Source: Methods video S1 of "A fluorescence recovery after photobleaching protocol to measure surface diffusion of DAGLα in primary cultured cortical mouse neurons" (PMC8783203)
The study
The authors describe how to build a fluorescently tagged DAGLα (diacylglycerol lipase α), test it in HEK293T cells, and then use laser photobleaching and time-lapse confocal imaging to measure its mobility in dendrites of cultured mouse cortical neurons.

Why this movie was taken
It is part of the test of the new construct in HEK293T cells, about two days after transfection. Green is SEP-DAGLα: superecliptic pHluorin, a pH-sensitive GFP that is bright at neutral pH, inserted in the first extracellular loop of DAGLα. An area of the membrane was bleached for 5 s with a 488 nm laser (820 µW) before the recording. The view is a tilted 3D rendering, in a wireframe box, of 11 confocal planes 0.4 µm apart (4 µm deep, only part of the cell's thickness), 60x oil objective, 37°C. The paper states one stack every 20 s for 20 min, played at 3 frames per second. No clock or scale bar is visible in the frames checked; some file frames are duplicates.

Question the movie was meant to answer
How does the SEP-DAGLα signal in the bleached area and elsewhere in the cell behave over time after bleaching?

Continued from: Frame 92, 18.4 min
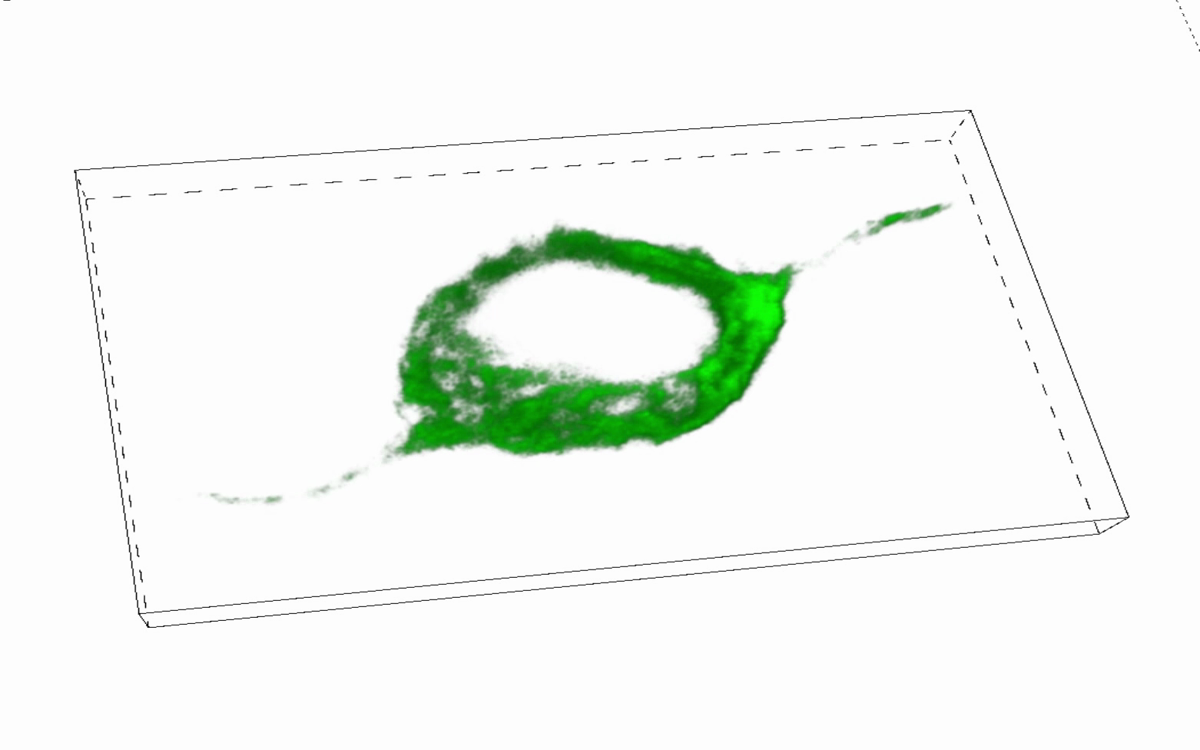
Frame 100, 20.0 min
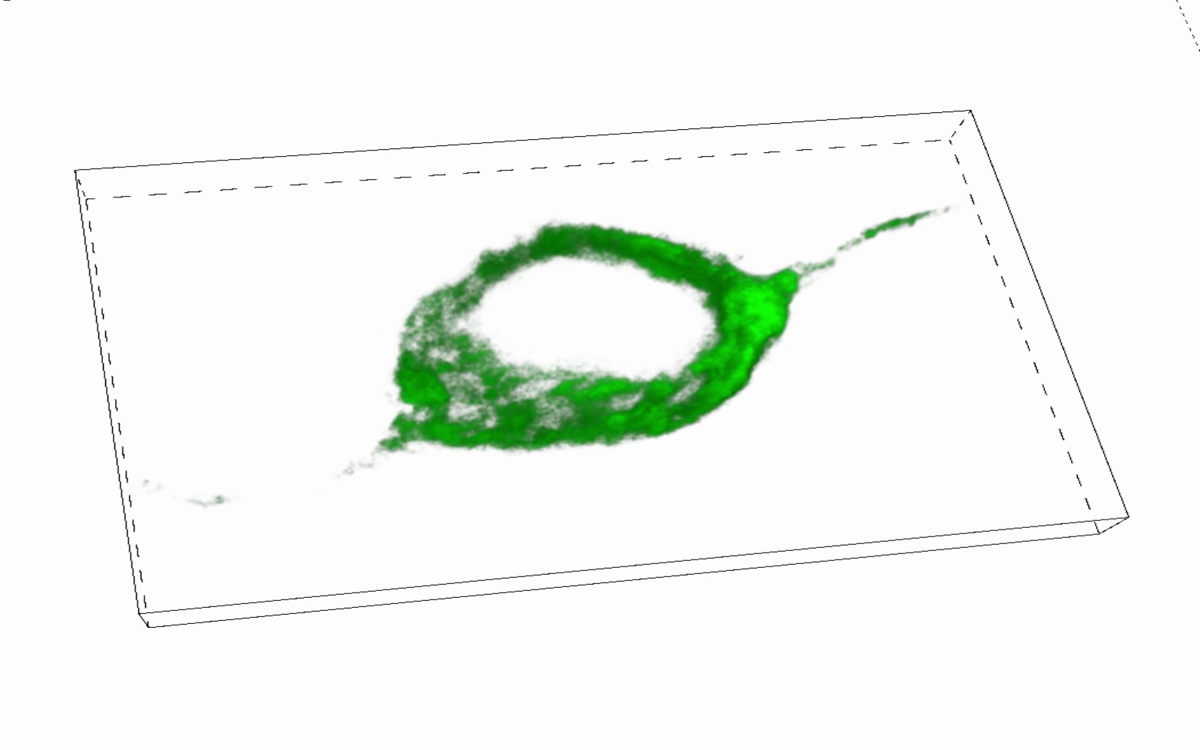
SEP-DAGLα still occupies the whole bleached stretch, but shows no clear net gain over the last 1.6 min. The band on the enzyme-rich side keeps its reach and gains slightly, while the sparse stretch near the opposite end turns lacy again from about 19.2 min and loses about a tenth of its signal. This quick reversal supports membrane folding or movement through the planes as part of the filling there. Beside it, the wall gathers into a dense clump by 20.0 min as the mesh around it opens. This repeats the earlier gather-and-loosen behaviour and favours refolding over exocytosis.

The base of the nearby process draws outward until about 19.6 min and then frays, while signal further along the process breaks into scattered traces. On the other side, the enzyme-rich corner draws into a neck and its thread returns, so the margin is being pulled out at both ends and is still remodelling.

Over 20 min, the early edge-inward return suggests that much of the labelled enzyme is mobile. The corner and dense wall dim meanwhile, as exchange with the bleached area would predict, although imaging bleaching could do the same. Without pre-bleach or bleaching-corrected intensities, these frames cannot give a mobile fraction, exclude scattered exocytosis or separate surface from ER enzyme.

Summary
DAGLα spans the membrane and makes 2-AG on its cytosolic side. Its SEP tag shines mainly at the surface, perhaps with some ER, so signal returning to the bleached area reports unbleached enzyme arriving by diffusion or exocytosis. At 0.0 min, enzyme formed a broad curved wall with one open side, probably the bleached stretch. To about 5 min, signal extended into this gap mainly from the wall on the side of the enzyme-rich corner. By 7.3 min, sparse signal from both ends nearly met, and by 9.9 to 11.9 min a thin band crossed the gap. Net signal there changed little from about 12 to 16 min, rose about 30% by 18.4 min, mostly toward the opposite end, and showed no clear further gain by 20.0 min. The early edge-inward filling favours lateral diffusion; the later swings partly follow membrane movement. Meanwhile the corner stayed densest but dimmed, the wall beside the gap's opposite end became lacy and repeatedly regrouped, and both processes thinned. The cell body shifted back and forth and its margin remodelled, which changes how much membrane each imaged region contains.

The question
The movie answers this partly. SEP-DAGLα returns to the probable bleached area over about 20 min: the gap is open at 0.0 min, faintly outlined at 4.8 min, bridged by 11.9 min, and denser but still lacy near the opposite end at 20.0 min. Relative to the highest rendered signal the gap reaches (18.4 min), it holds about 20% at 4.8 min and 80% at 11.9 min. This describes the time course, not a recovered fraction. Elsewhere, the corner stays brightest but loses about a quarter of its displayed signal, mostly in the first 12 min, and the lower wall loses a similar share. Only about a third of the signal lost outside the gap reappears inside it, so imaging bleaching, internalisation or membrane leaving the planes probably adds to exchange. The process beside the opposite end nearly loses its signal by 20.0 min. The file holds 46 distinct volumes where about 61 are expected, so the times, worked out from frame number, are approximate. Without a pre-bleach frame, calibrated intensities or an unbleached reference cell, the movie cannot give a mobile fraction or rate, or separate diffusion from scattered exocytosis.

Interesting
First, the gap fills at first mostly from the enzyme-rich side. A larger supply of unbleached enzyme there could drive more net diffusion. The early asymmetry is clear, but its cause is uncertain because uneven bleaching could leave one end easier to refill. A faint patch also stands out within the gap from about 6 to 12 min, perhaps a fold or a less bleached spot. Bleaching matched spots beside each end, with a freely diffusing membrane marker, would test this.

Second, the corner stays densest for 20 min despite changing shape and dimming. Folded membrane or retained enzyme could explain it, as could some internal near-neutral pool such as ER. I am confident of the persistence and the dimming, not the causes. A second membrane marker, photobleaching of the corner, a brief acidic wash to quench surface SEP and an unbleached neighbouring cell would separate these.

Third, the wall beside the opposite end gathers and loosens (14.1, 16.2, 20.0 min) while the nearby process fades and fragments. Actin-driven refolding is plausible, but movement through the planes or internalisation could contribute, and the changes spill into the gap's apparent recovery. Thicker stacks with an actin marker, latrunculin and an endocytosis block would help.

